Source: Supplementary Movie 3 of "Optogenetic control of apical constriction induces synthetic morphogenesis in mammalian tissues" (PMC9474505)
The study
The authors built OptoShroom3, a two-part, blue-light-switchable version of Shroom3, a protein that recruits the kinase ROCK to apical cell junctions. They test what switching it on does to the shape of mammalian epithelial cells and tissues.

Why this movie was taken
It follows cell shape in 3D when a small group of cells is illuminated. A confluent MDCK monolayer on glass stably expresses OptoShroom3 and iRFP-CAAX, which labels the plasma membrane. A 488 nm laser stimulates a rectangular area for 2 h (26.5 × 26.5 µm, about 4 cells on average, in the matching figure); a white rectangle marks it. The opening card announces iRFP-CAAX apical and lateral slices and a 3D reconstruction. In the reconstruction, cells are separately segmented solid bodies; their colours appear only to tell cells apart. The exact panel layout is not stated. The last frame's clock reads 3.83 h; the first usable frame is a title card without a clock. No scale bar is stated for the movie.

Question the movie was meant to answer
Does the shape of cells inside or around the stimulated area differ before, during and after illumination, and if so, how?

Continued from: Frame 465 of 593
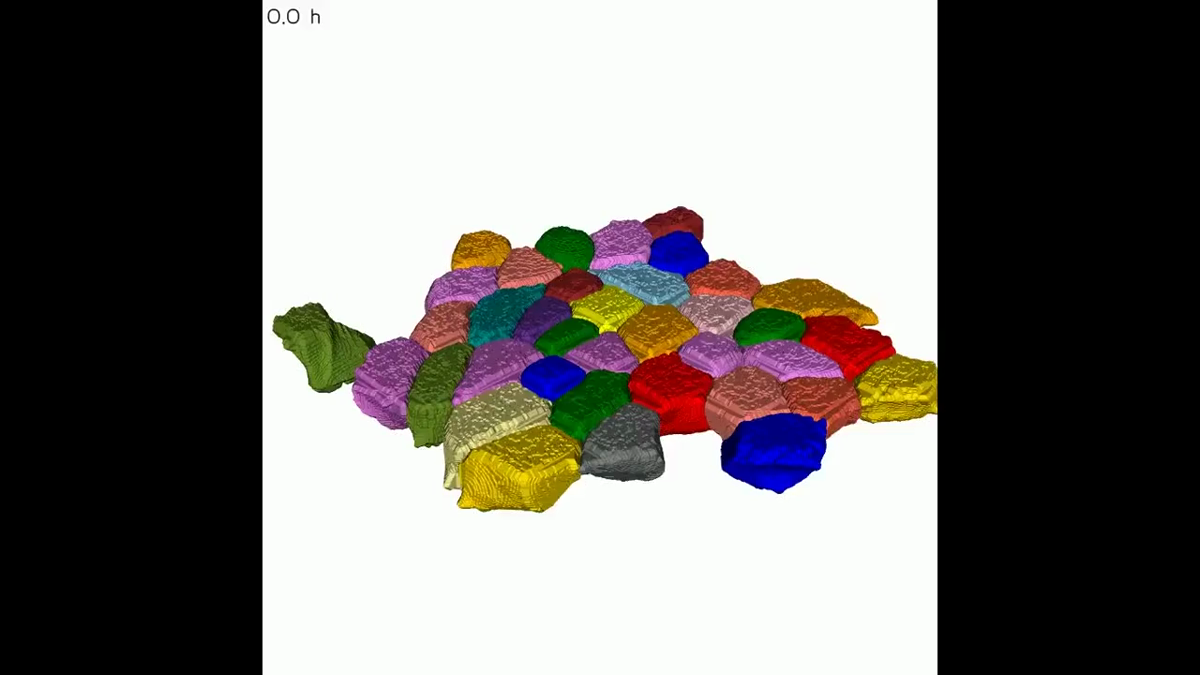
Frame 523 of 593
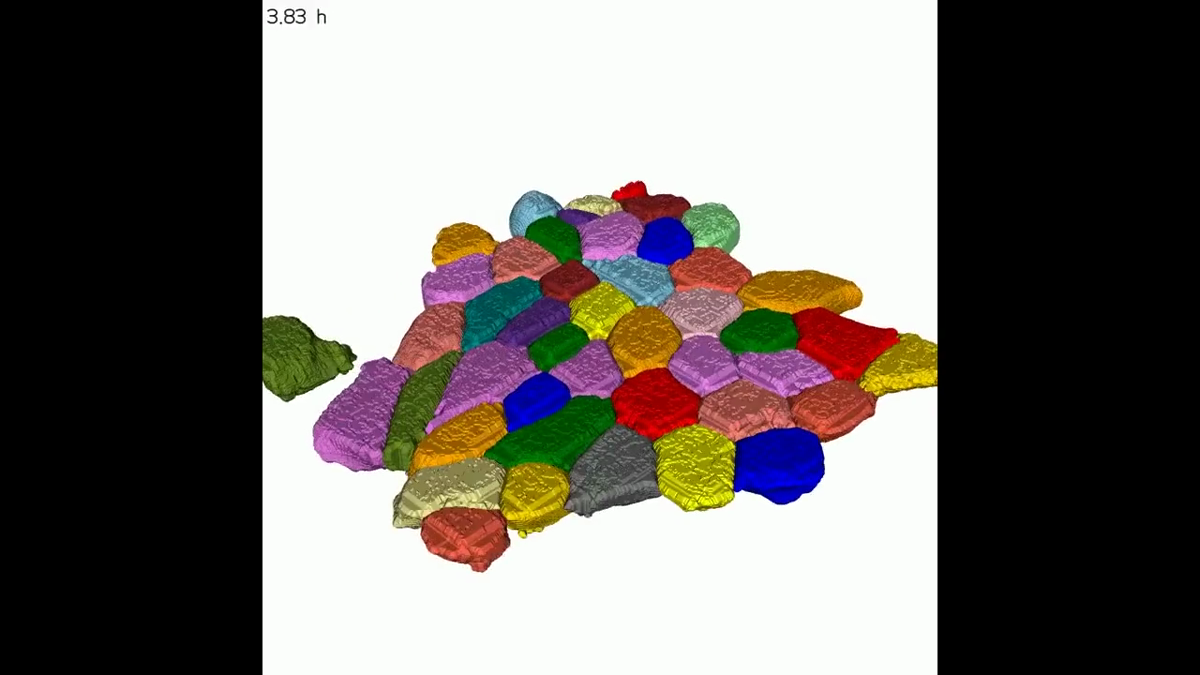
Two processes run side by side in the MDCK sheet: light-driven tightening in the middle and cytokinesis at the near margin. This replays the same recording, but the margin view settles the division question. At 2.0 h one rounded cell is pinched into two lobes, as expected when an actomyosin ring closes at its equator, while the adjoining cell already appears as two bodies. By 2.17 h all four daughters are separate, and they flatten by 3.17 to 3.83 h as they presumably regain adhesion. The neighbouring cell lengthens a little by 2.0 h, when division reshapes the space beside it, but mostly after 2.5 h, as the daughters spread and the illuminated group relaxes. That favours repacking over pull from the contracting group, although recoil of the sheet and the rising viewpoint add to it.

Several small central cells are already narrower at 0.67 h, which agrees with the 40 min slices. They tighten further by 1.17 h, stay compact through 2.5 h and broaden from 2.67 h. The rising viewpoint also widens the late upper faces, and the central cells' height remains hidden here.

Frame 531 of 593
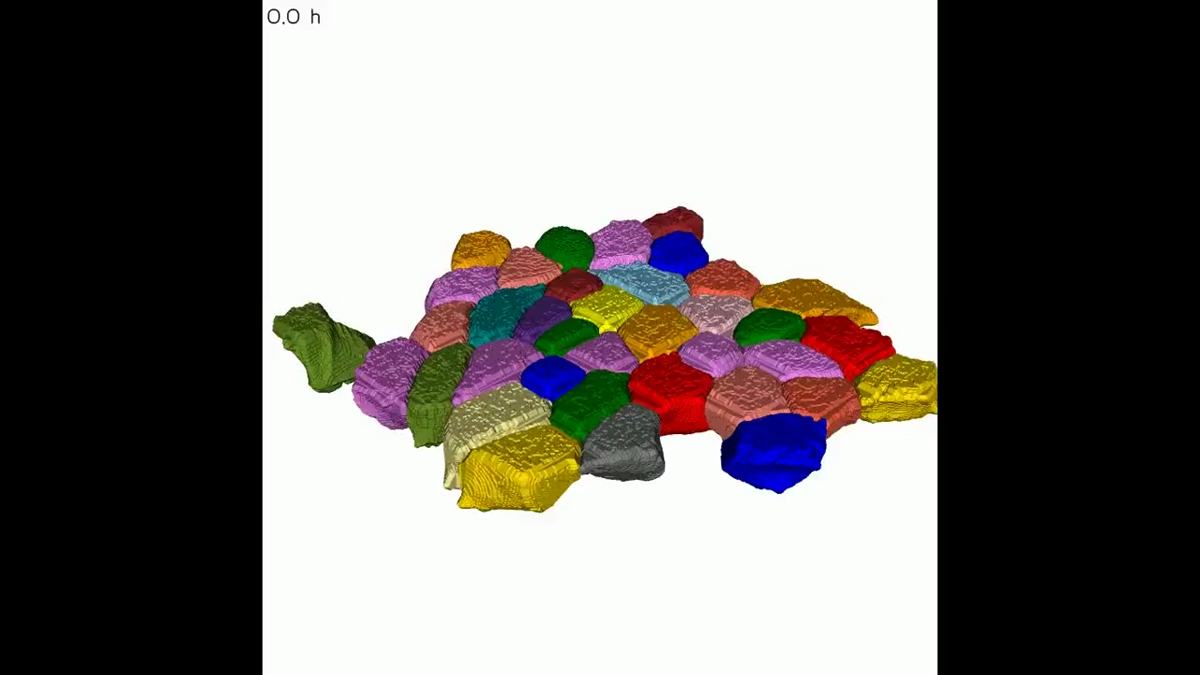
The MDCK cells have not relaxed suddenly: the clock falls from 3.83 h to 0.0 h, so the same reconstruction has restarted before stimulation and adds no new contraction or replicate.

Comparing the two ends again, the central cells keep nearly the same contacts, which supports tension rising and falling without much neighbour exchange. Lasting change lies beside the two divisions. There I would widen the earlier account of one elongated neighbour: several cells bordering the four daughters are longer at 3.83 h than at rest. One stretches across the viewing direction, so the steeper final view alone cannot explain it. That pattern suggests that local repacking spread through cell contacts as the daughters settled, although residual pull from the illuminated group remains possible.

The space between two near-margin cells at 0.0 h is occupied at the end by another body. In a confluent sheet this is more likely a newly segmented cell than a closed wound.

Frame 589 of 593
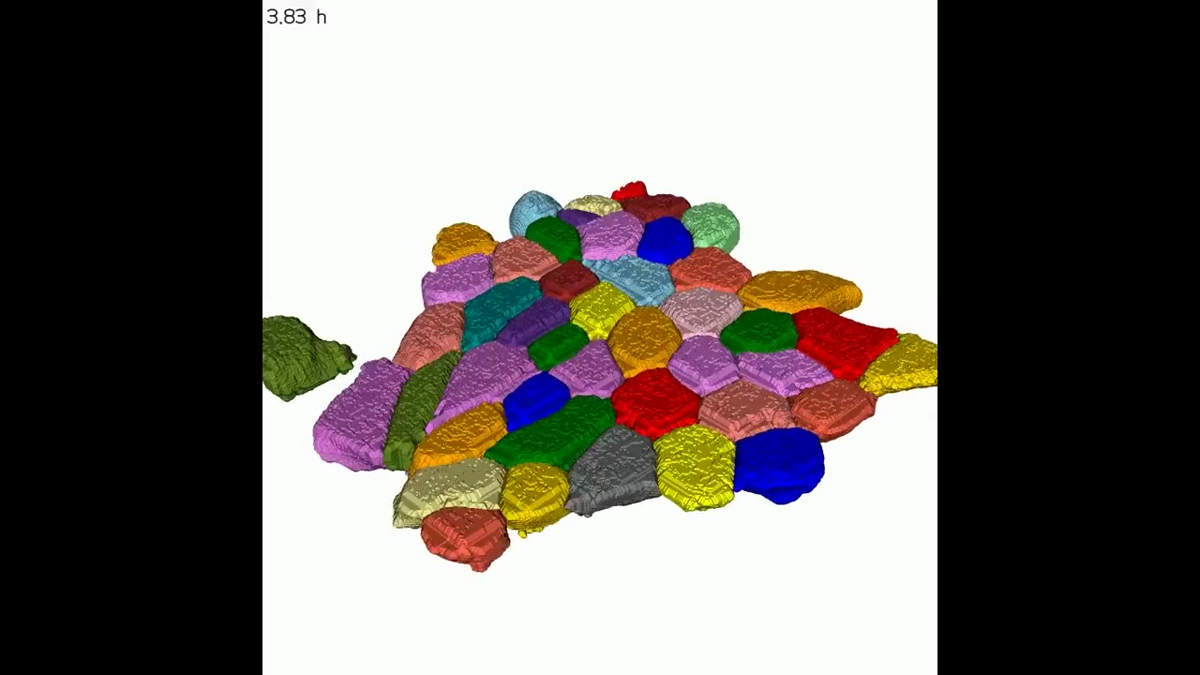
The central MDCK cells again tighten and relax while two margin cells divide; this is the same recording, so it adds timing rather than a replicate. Several small central cells have begun to narrow by 0.67 h, are narrower and more domed at 1.33 to 1.83 h, and widen from 2.67 h, soon after the light goes off, continuing through 3.17 h. A prompt start followed by slow completion fits OptoShroom3's halves separating in the dark, then ROCK-driven tension decaying, though that tension is inferred.

Each margin cell pulls in its pointed extensions by 1.33 h, before full rounding, probably as mitotic cells loosen their grip on the glass. The outermost daughter is still nearly spherical at 2.67 h and flattens by 3.17 h. Cells bordering the daughters keep lengthening to 3.83 h while the central cells widen, which favours repacking over residual light-driven pull, although recoil of the sheet and the steeper view add some apparent length.

Overall, local activation narrows cells reversibly without a visible fold. This view hides their height and basal width, but the lateral slice showed them taller during light.

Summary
MDCK cells form a single sheet in which apical junctions carry an actomyosin belt, adhesion passes tension to neighbours and the glass resists basal movement. Blue light joins the OptoShroom3 halves, which should bring ROCK to those junctions. At 0 min the cells are low, box-like and unequal in apical size. The rectangle is on from 30 to 150 min. The five cells mainly inside it shrink by about 13% on average at 40 min and 25 to 28% from 80 to 150 min, ranging from a fifth to almost half of their apical area. Meanwhile the cells in the lateral slice grow roughly 15% taller with the base in place, and most surrounding cells are drawn about 2 µm toward the group. Widening is under way at 160 min, about half of the loss is regained by 170 min, and most cells are near their starting size by 230 min; height has recovered by 170 min. Central cells keep nearly all their neighbours, and no pit or fold forms. Two margin cells round up by 1.5 to 1.83 h, one is pinched into two lobes at 2.0 h, and four daughters are separate by 2.17 h and flatten by 3.83 h. Both views are replays of what is probably one recording. Rising ROCK and myosin activity is inferred, not seen.

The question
The movie answers largely yes for this one group. Illuminated cells narrow apically and become taller during light, and both changes reverse in the dark, as the slices show (frames 251 to 399); the 3D replays (frames 401 to 589) agree in timing, with narrowing from about 0.67 h and widening from 2.67 h. Around the rectangle, cells on its border narrow too, some by about a third, while most cells further out keep their area but shift inward and largely return. In the slice one illuminated edge cell becomes a wedge with a narrow apex and an unchanged base, and its outer neighbour widens apically. Basal area and volume are not resolved beyond that one line. Some neighbours elongate and stay so, yet nearby divisions and crowding make light an uncertain cause. One small group, no dark control and a changing 3D viewpoint limit the answer.

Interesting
First, narrowing cells grow taller instead of folding the sheet, and their cross-section in the slice stays roughly constant. Displaced cytoplasm probably goes into height while adhesion to glass holds the base. Confidence is moderate, since only three cells lie in the slice. Volume and basal-area measurements, repeated on a soft or detached substrate, would test it.

Second, cells straddling or touching the rectangle's border narrow rather than stretch, although passive neighbours of a contracting group should be stretched. Their shared junctions may be activated, or light may spread beyond the rectangle. Confidence is moderate for the change, low for the cause. Imaging the ROCK-binding half at the border, or mixing in cells without OptoShroom3, would separate these.

Third, recovery is incomplete in detail: the slender central cell regains its length, but its tapered end broadens during light and stays broad at 230 min. Held tension may have remodelled its junctions, although ordinary drift could do this. Cells bordering the four daughters also keep lengthening to 3.83 h while central cells widen, so division probably repacks neighbours. Confidence is low to moderate. Varying the light duration, with dark controls and sheets blocked from entering mitosis, would test both.

